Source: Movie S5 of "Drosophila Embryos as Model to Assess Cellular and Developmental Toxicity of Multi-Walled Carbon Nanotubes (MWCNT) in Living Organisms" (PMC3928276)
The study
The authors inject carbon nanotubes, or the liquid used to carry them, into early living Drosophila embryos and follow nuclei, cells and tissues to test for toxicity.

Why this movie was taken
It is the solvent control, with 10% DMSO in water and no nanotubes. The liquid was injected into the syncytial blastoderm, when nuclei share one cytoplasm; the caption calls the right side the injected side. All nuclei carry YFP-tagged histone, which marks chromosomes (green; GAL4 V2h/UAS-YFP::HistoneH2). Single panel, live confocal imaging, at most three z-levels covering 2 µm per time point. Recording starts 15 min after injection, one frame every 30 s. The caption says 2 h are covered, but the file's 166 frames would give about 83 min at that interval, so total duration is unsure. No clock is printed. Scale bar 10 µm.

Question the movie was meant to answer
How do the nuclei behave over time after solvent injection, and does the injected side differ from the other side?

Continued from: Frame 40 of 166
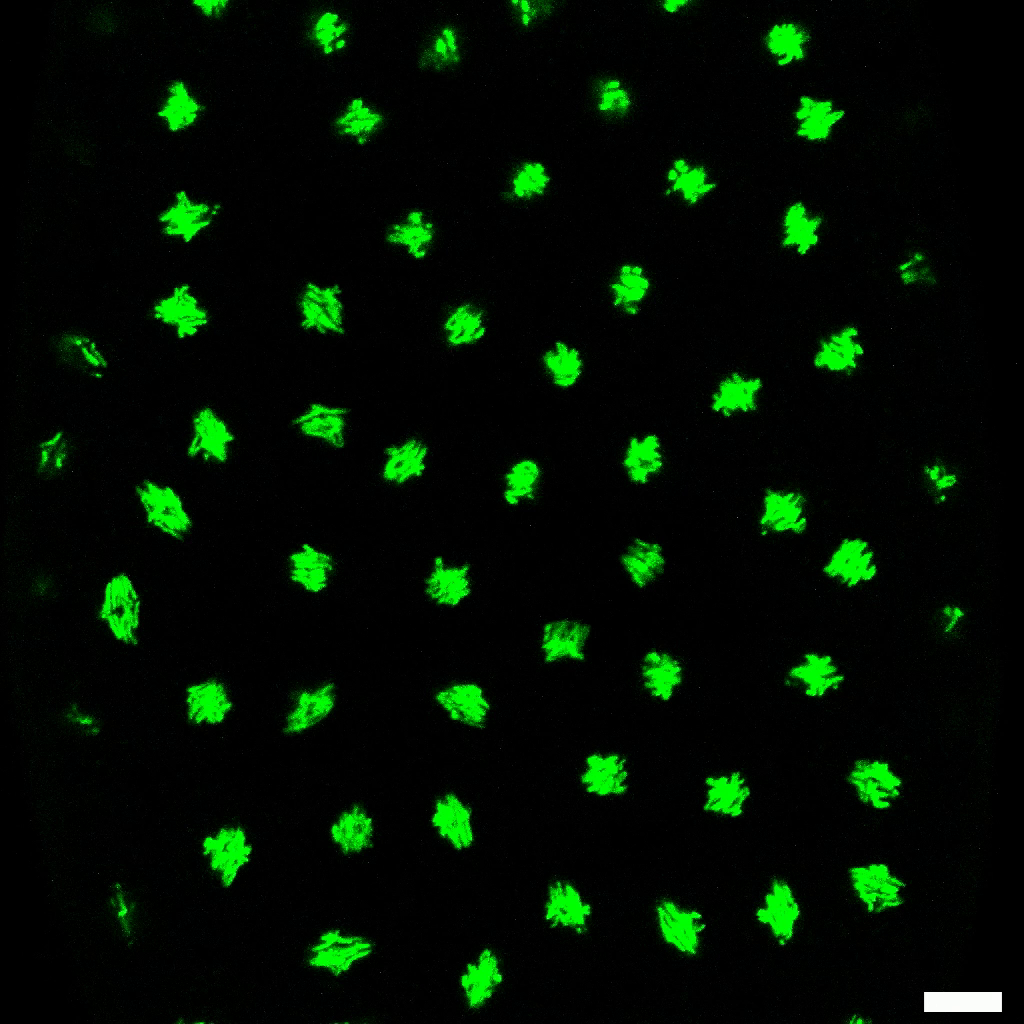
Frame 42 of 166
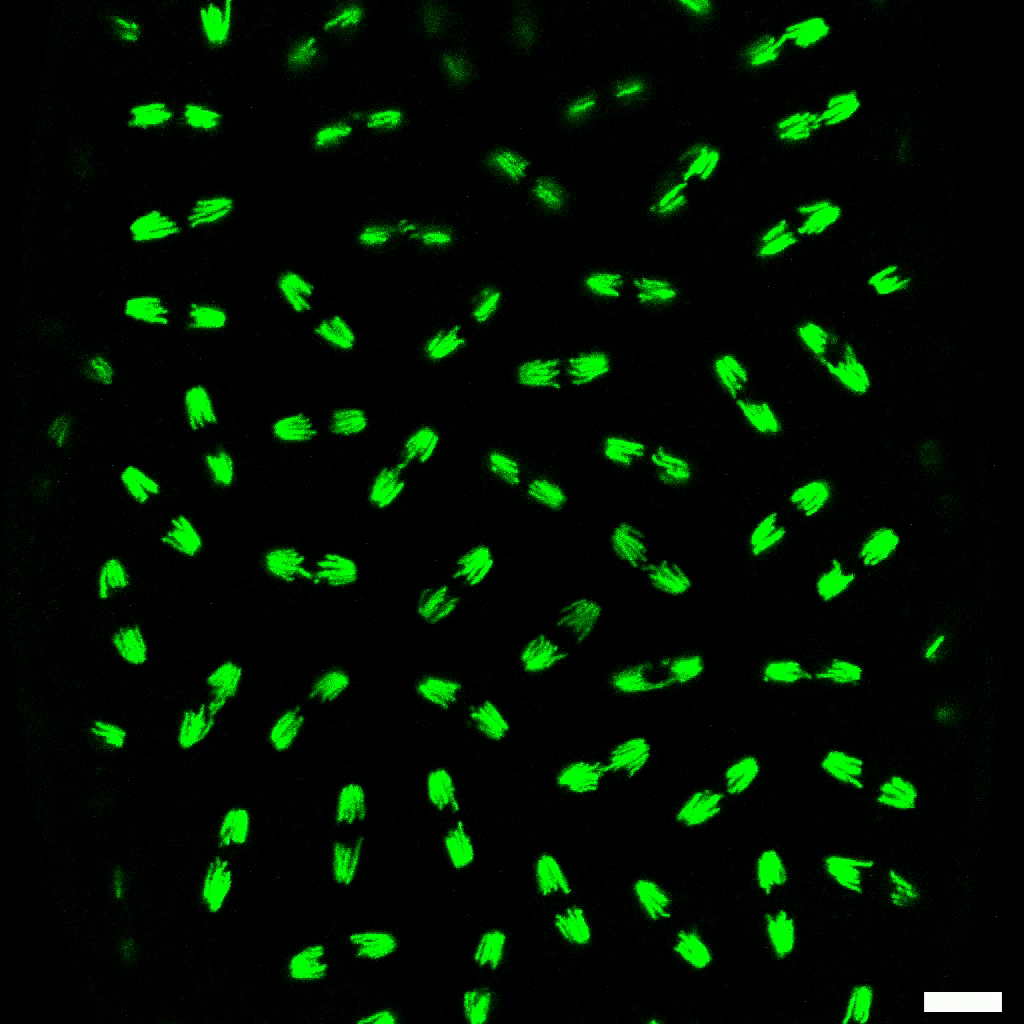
The sister chromosomes have separated into paired daughter sets throughout the field, so APC/C and separase have probably released cohesion almost together. From overlapping masses, sister sets move to about 6–9 µm apart in about 30 s. Each forms a blunt cap with arms trailing toward its sister, as expected when kinetochores lead and arms drag through the cytoplasm.

Separation is widest near the margin opposite the injected side, where anaphase began first. Several central and injected-side pairs are nearer 6 µm, and some still touch through thin arms; one has strands around an open gap, and an upper-central pair has chromatin left between its sets. These are probably arms still disentangling, but lasting bridges would suggest incomplete decatenation or damage. No plate remains clearly undivided on either side.

Some nuclei at both margins show only one set, consistent with tilted spindles whose other half lies outside the thin imaged layer.

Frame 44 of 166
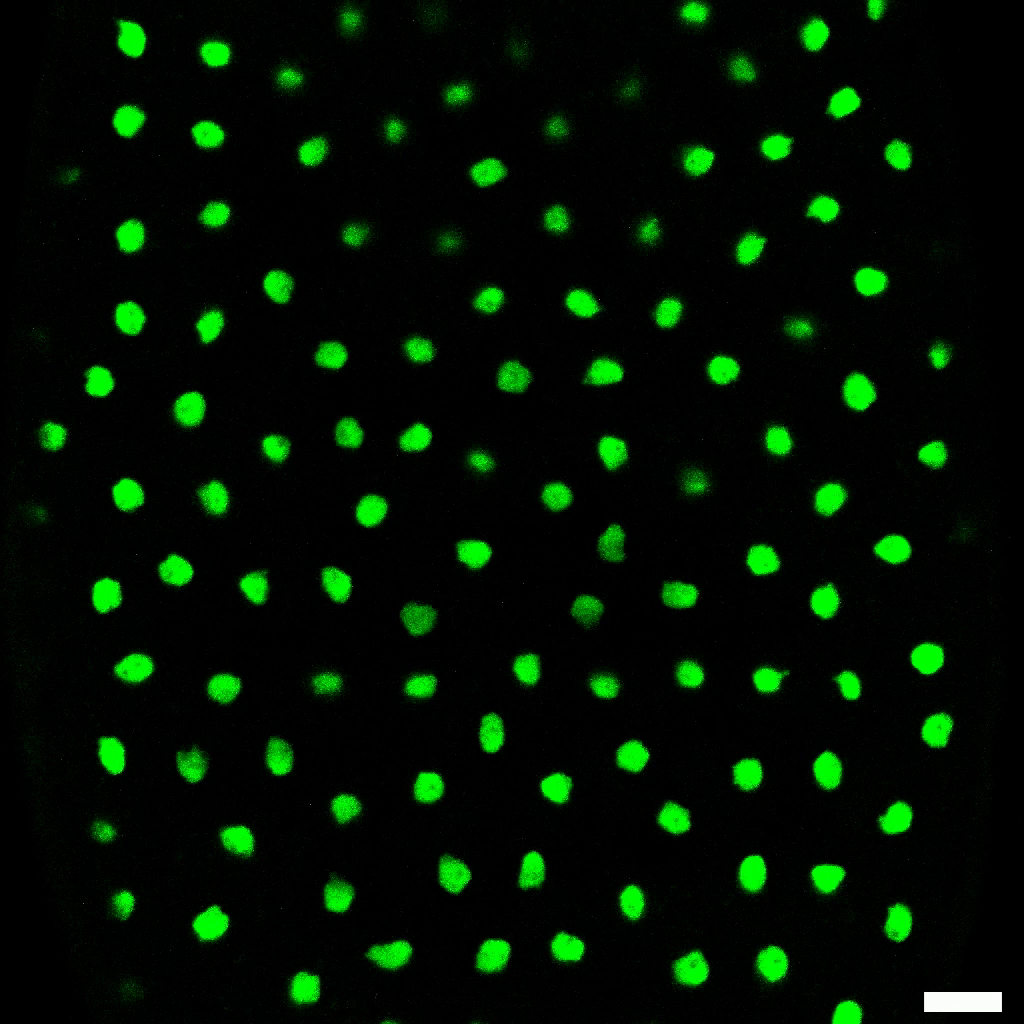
The daughter sets have finished anaphase and collapsed into compact telophase nuclei within about 1 min. Most of the travel comes in the first 30 s, when sisters move from roughly 6–9 to 10–12 µm apart, probably through spindle elongation. They then barely separate further; the trailing arms draw in and finger-like sets round up into masses about 4–5 µm across, consistent with falling Cdk1 activity and envelope membrane closing around chromatin.

The strands and chromatin left between sisters last time resolve within the first 30 s, so they were late-separating arms, not lasting bridges. One injected-side pair keeps short nubs facing each other, without a continuous link. Faint gaps in some lower and marginal nuclei may mark the first decondensation.

Several faded marginal nuclei return as bright pairs on both sides, which favours chromosomes leaving the imaged layer over permanent sinking. Injected-side nuclei exit mitosis on schedule, and the twofold-denser array shows that this division, too, was productive.

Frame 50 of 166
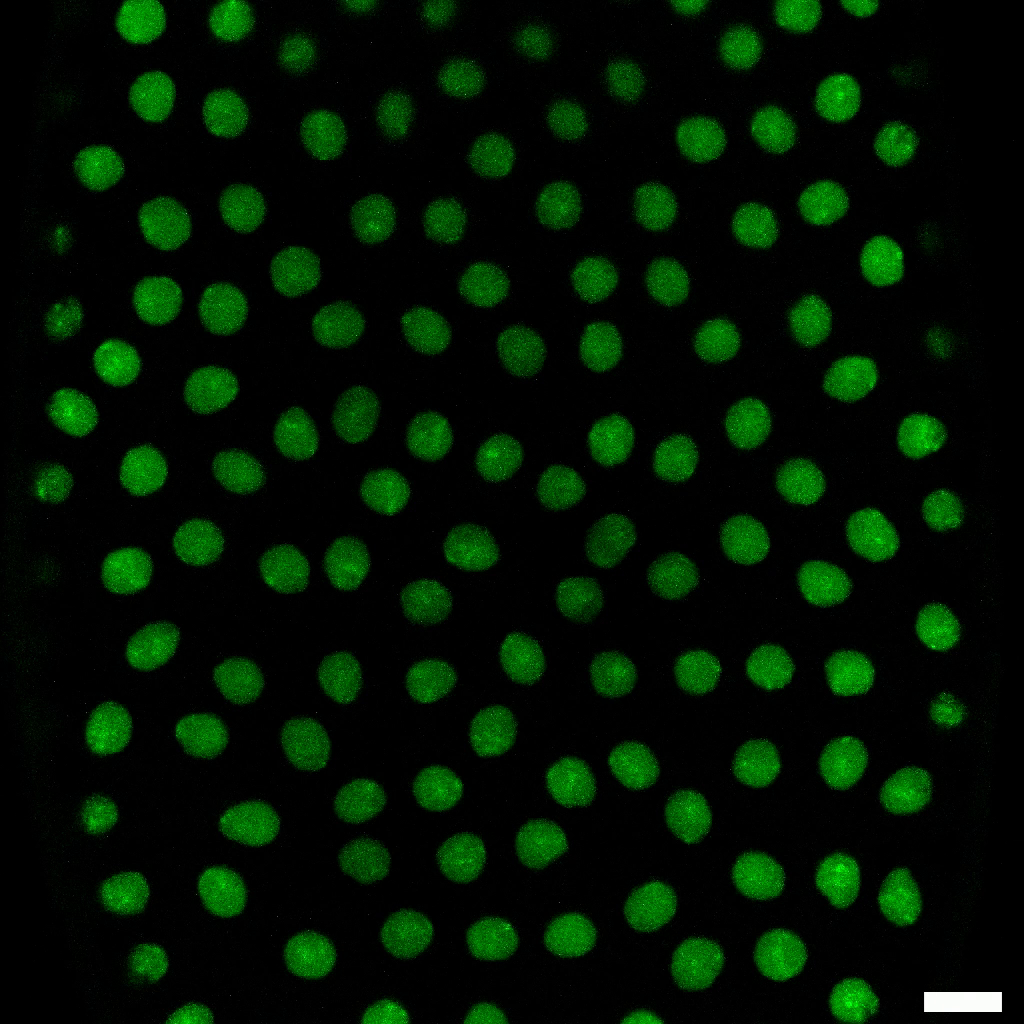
The daughter nuclei have re-entered interphase in about 2.5 min, swelling from masses about 4–5 µm across to smooth spheres or broad ovals of about 6.5 µm. Within the first minute, lobed outlines and dark internal gaps appear, and several nuclei become rings, probably because telophase chromosomes cluster around the spindle axis before chromatin spreads into the middle. The gaps then fill as histone-YFP dims and evens out, consistent with decondensation and import-driven swelling. DNA replication is probably starting.

The remaining nubs on the injected side are absorbed. A few nuclei there still have slight notches, but most match the others in size and smoothness, with no visible loss.

Nuclei near the margin opposite injection shift about 3–4 µm, partly inward, while many central ones move less. This partly reverses the earlier outward spread there. In other syncytial embryos, cytoplasmic flow and spindle-driven displacement can be followed by elastic return, though embryo movement may also contribute.

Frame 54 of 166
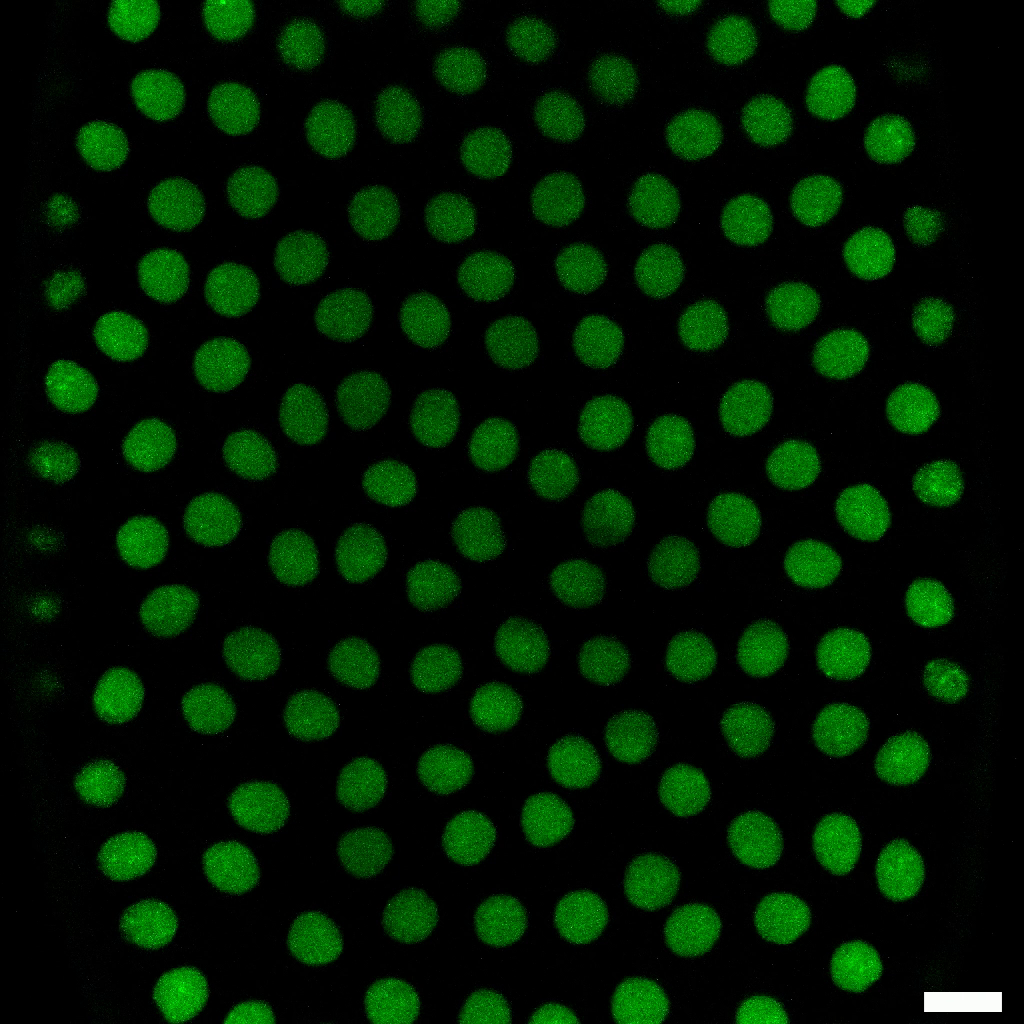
The nuclei are deepening into interphase, now growing slowly from about 6.5 to 7 µm over about 1.5 min. Chromatin is already largely decondensed, so continued import through nuclear pores probably drives this growth. Remaining bright patches, clearest in several injected-side nuclei, fade into an even histone-YFP fill, and the last notches there round out. That favours leftover compact chromatin over damage. S phase is probably running, though histone cannot show it.

The nuclei are still smaller than at the last interphase (about 8 µm). They may not have finished growing, and each now shares cytoplasm with about twice as many neighbours.

Nuclei at both margins move about 3–4 µm along the same axis, while central ones move only 1–2 µm and those at the far end hardly move. This gradient points to cortical or cytoplasmic flow rather than rigid embryo drift, and the flow is not confined to the injected side. No nuclei there are clearly lost.

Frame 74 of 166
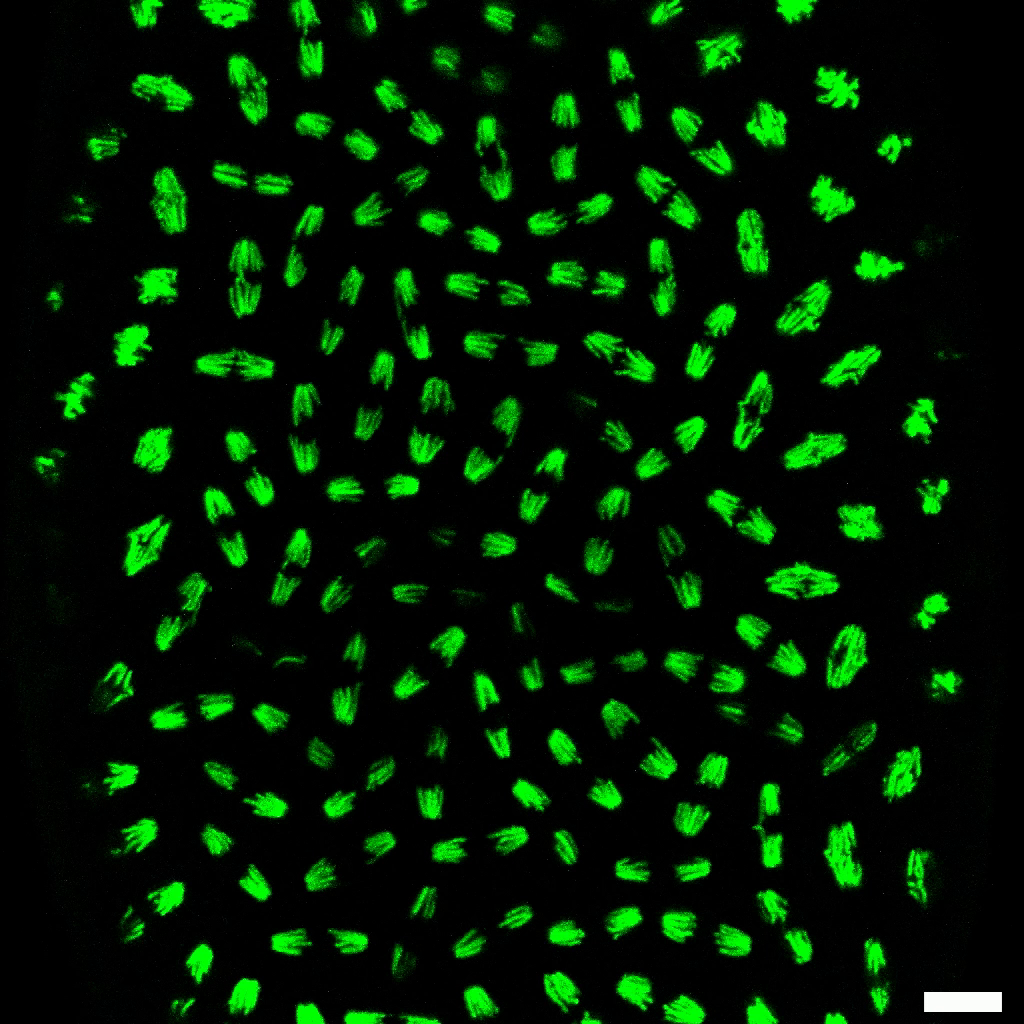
The nuclei complete S phase and enter the next mitosis as a visible wave. Faint histone foci thicken into threads, the surrounding haze disperses as plates form, and central plates stay aligned until anaphase begins, about 13.5 min after the last onset versus 11 before. This slowing fits normal cycle lengthening, which in other embryos reflects later satellite replication and, in part, the replication checkpoint restraining Cdk1 (PMC5963817).

The earlier margin-to-centre order has reversed. Central sisters are already about 6–8 µm apart, with trailing arms; nuclei farther out are just splitting, and many marginal ones remain in metaphase. The lag was already visible as the haze dispersed, first in the lower centre and 1–1.5 min later at the upper margins, so late mitotic entry probably contributes. It extends farther along the injected side, while the lower opposite margin is already in anaphase. A mild solvent or wound delay is possible, but the opposite margin's upper part lags too, favouring a wave.

Some sisters are still joined by thin strands, probably late-separating arms. Several dim central sets may lie outside the imaged layer; sinking cannot yet be excluded.

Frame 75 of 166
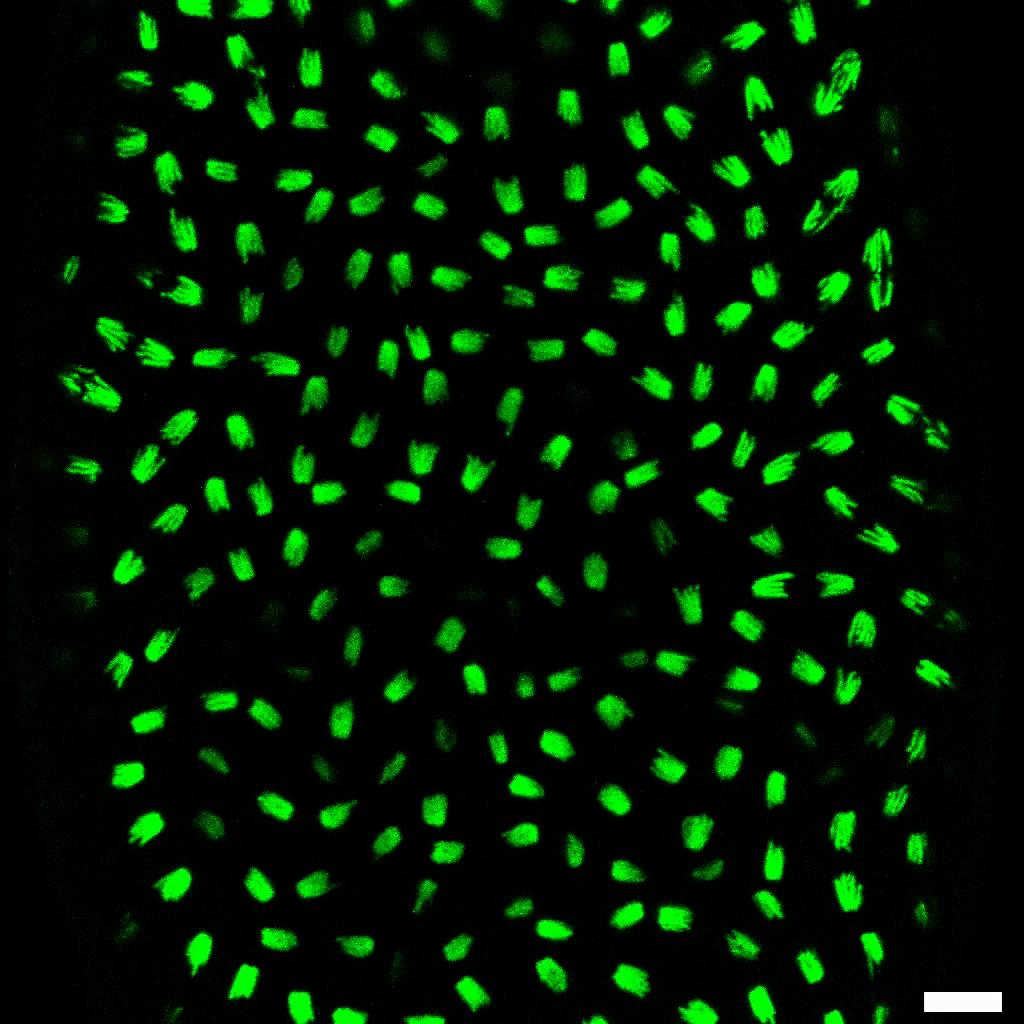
The anaphase wave reaches both margins within 30 s, and every clearly visible metaphase plate has now split, so the outer plates were late rather than arrested. On the injected side, plates that were still intact have become sister sets up to about 7 µm apart. The outermost are just separating, with stretched arms still overlapping, and the opposite margin has nuclei at the same stage. This weakens the case for an injection-side block, though a slight delay remains possible. APC/C activation and separase release probably follow the wave of Cdk1 activity.

Central nuclei, ahead by roughly a minute, are in late anaphase to early telophase. Their sisters reach about 9–10 µm apart, probably through spindle elongation, and trailing arms draw in to leave blunt blocks. Most strands seen there have resolved, but one pair near the margin opposite injection has chromatin left between its sets, perhaps lagging arms. Several already dim central sets fade further; leaving the imaged layer or sinking both remain possible.

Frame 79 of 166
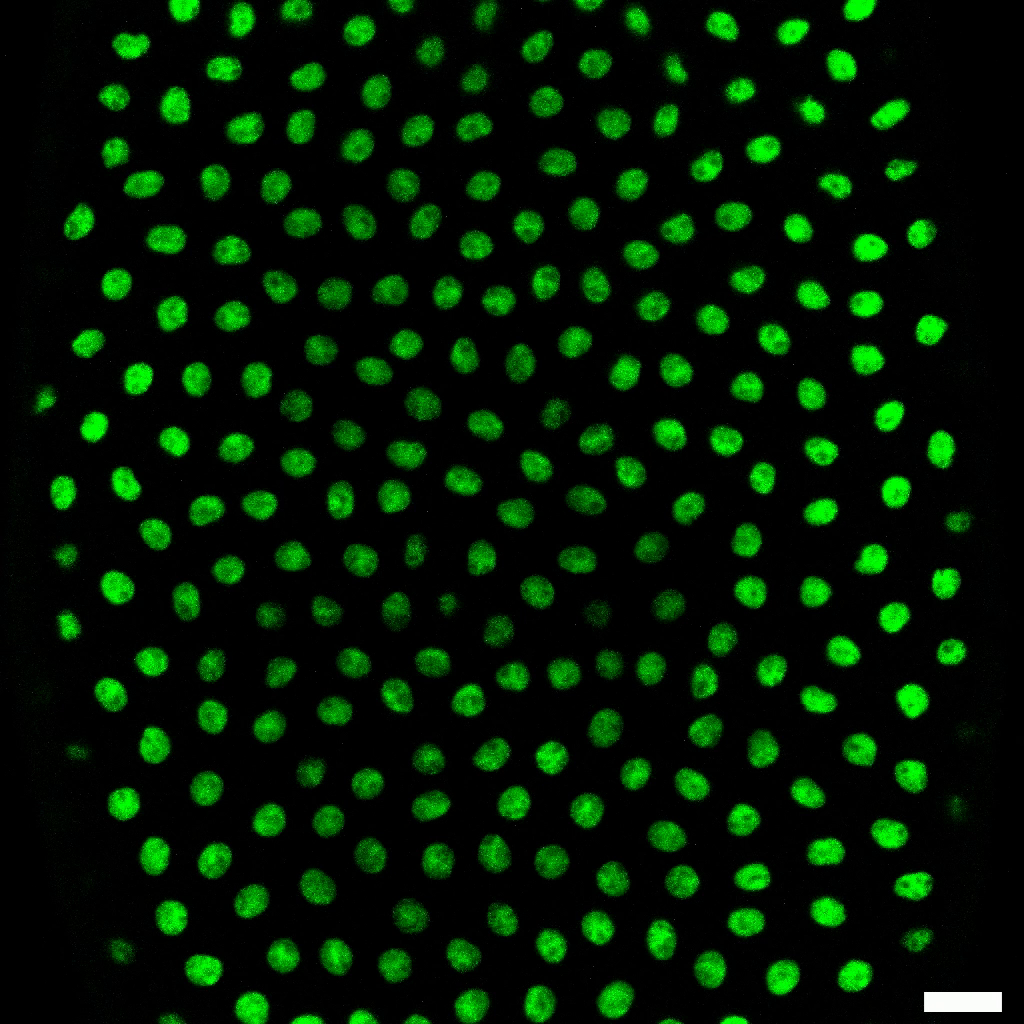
The nuclei have left mitosis and are rebuilding for the next interphase, probably cycle 13, within about 1.5 min. Arms retract first, leaving blunt masses. These then swell quickly into nuclei about 4–5 µm across, with small dark gaps, as histone-YFP dims and spreads. This fits envelope closure, chromatin decondensation and import. Nearest neighbours are only about 7 µm apart.

The wave persists through exit: central nuclei look evener and dimmer, marginal ones brighter and lumpier. On the injected side, late plates have also formed daughters, so any delay was short. Thin strands briefly join a pair on each side before parting. A few upper injected-side nuclei remain small and angular, either lagging or mildly damaged; their later growth should tell.

Most faded central sets return as nuclei, favouring movement out of the imaged layer over sinking; a few stay faint. As nuclei re-form, the array shifts about 2 µm toward the margin opposite injection and its lower end moves 2–4 µm outward, suggesting renewed post-mitotic flow.

